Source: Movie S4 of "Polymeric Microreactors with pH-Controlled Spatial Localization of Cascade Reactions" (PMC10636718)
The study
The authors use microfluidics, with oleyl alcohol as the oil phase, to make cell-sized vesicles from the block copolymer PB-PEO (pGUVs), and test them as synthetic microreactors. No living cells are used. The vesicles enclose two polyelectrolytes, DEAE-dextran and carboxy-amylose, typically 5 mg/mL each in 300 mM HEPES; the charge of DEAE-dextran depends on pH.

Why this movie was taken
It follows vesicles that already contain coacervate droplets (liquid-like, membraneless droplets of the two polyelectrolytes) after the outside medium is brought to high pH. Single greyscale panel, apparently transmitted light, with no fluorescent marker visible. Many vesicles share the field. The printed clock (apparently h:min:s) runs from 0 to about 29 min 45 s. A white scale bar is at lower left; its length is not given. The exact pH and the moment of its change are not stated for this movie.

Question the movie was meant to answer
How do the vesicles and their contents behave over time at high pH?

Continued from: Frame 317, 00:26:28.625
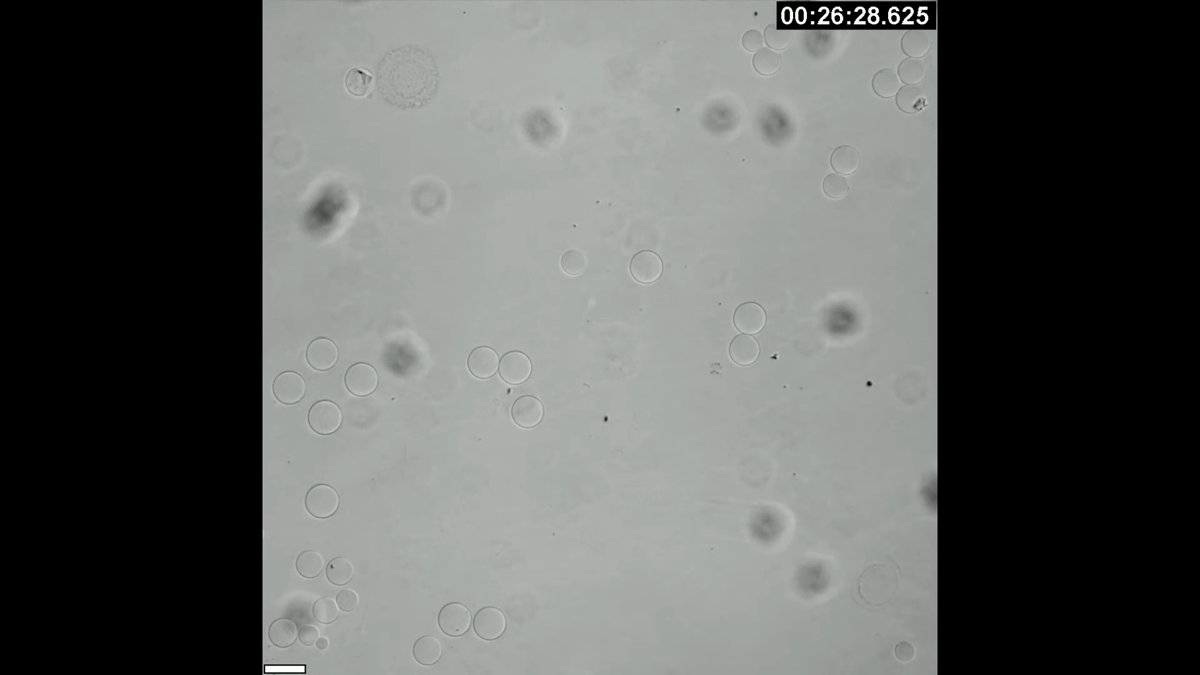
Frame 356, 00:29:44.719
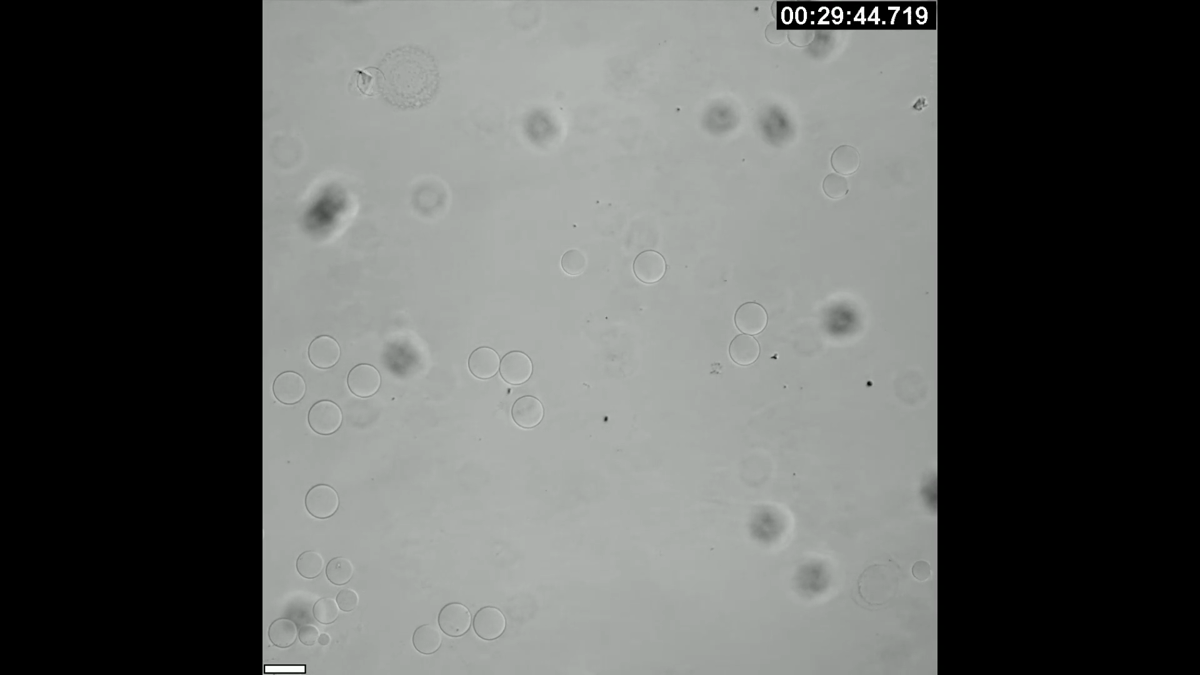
The vesicles end the recording intact and mixed, about 22 minutes after dissolution. No coacervate re-forms, the swollen size of about 12% above the starting width holds, and 17 minutes have passed since the last probable rupture. Outlines fade together near 29:09 but recover by the end, so this was an image-quality lapse, not membrane failure.

The four-member group leaves at the upper-right corner by about 29:09, still joined when last visible; its debris stays behind. The upper trio also rises partly out of view, and the small lower-right vesicle climbs. Between 29:09 and the end, one bottom vesicle moves up to nearly touch a pair. The upper-left vesicle shifts rightward off the angular debris, so it had been held there only temporarily. The lower-left speck fades but remains within its outline, perhaps moving in depth inside the lumen.

Overall, high pH dissolves the droplets and the vesicles swell, while most membranes survive; with no label, polymer retention remains unproven.

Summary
PB-PEO membranes enclose DEAE-dextran, a weak polycation, and carboxy-amylose, a polyanion. The chains condense while enough DEAE amines stay protonated. For about five minutes, nearly every focused vesicle kept one round coacervate; only the smallest weakened earlier, from about 4:20. Dissolution then crossed the field, broadly from lower left to upper right, and finished by about 7:30. Single droplets vanished within tens of seconds, and none re-formed. Alkali probably reached the lumens and discharged DEAE-dextran after the buffering was overcome.

The vesicles also swelled. Stationary ones kept their size until about 3:00, were about 1% wider at 5:01, 6% at 7:32 and 8% at 8:17, then levelled off near 12% by about 12:00. Spacing between the centres of touching vesicles grew in proportion, which a focus change would not explain. Volume therefore rose by about 40%.

About nine compartments probably ruptured between 2:10 and 12:24, most after 5:46; several left small remnants. The survivors stayed round to 29:45 while uneven flow moved loose ones.

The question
At high pH the coacervates dissolve inside intact vesicles, the vesicles swell, and most survive while a minority burst. The movie answers this clearly for droplets and membranes: compare 2:45 (droplets present), 6:06 to 7:32 (dissolution) and 12:00 to 29:44 (droplet-free, round, swollen vesicles). The paper's low-pH movie is the reverse case. It shows what appear to be the same vesicles, matched by their arrangement and the fixed debris, starting without droplets, shrinking by about 7% in width and forming many droplets that merge to one; sizes at its end match those at the start here. The droplets are thus reversible across the two movies. Contents are answered only partly. The pale disc left by the large compartment at 8:17 suggests that its lumen still differed optically from the medium when it failed, which fits retained polymer, but there is no label to prove it. Internal pH was not measured, and there is no unchanged-pH control.

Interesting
1. *Swelling that starts before dissolution.* Widening begins about two minutes before most droplets fade, starts together on both sides of the field although dissolution is staggered, and continues for about four minutes after the last droplet. At low pH most shrinkage likewise precedes visible droplets. Dissolution is therefore probably not the main driver; an osmotic mismatch with the new medium, or entry of base and its counterions, fits better. I am sure of the swelling, but not of its cause or its link to rupture. Test: track diameters while matching outside osmolarity, with polymer-free vesicles as controls.

2. *Delayed, abrupt, spatially ordered dissolution.* Vesicle size and position together account for nearly nine tenths of the variation in clearing time, with smaller and lower-left vesicles first. This suggests a charge threshold set by alkali arrival, membrane permeability and buffering. Clearing crosses the field at least thirty times faster than vesicles drift, so diffusion or faster flow above the floor must carry the base. In related work, PB-PEO vesicles made with oleyl alcohol keep some of it in the membrane and let protons across quickly, while sodium chloride took hours to dissolve the same kind of coacervate (PMC13173656), which favours a pH effect over salt. Test: image pH dyes inside and outside while varying HEPES and vesicle size.

3. *Hinge-like contacts.* Touching vesicles pivot in both directions without fusing, and some groups travel together, suggesting weak adhesion, perhaps through residual oil or depletion by polymers released outside. I am moderately sure of adhesion and unsure of its source. Test: pull pairs apart with micropipettes after washing, and label the oil.

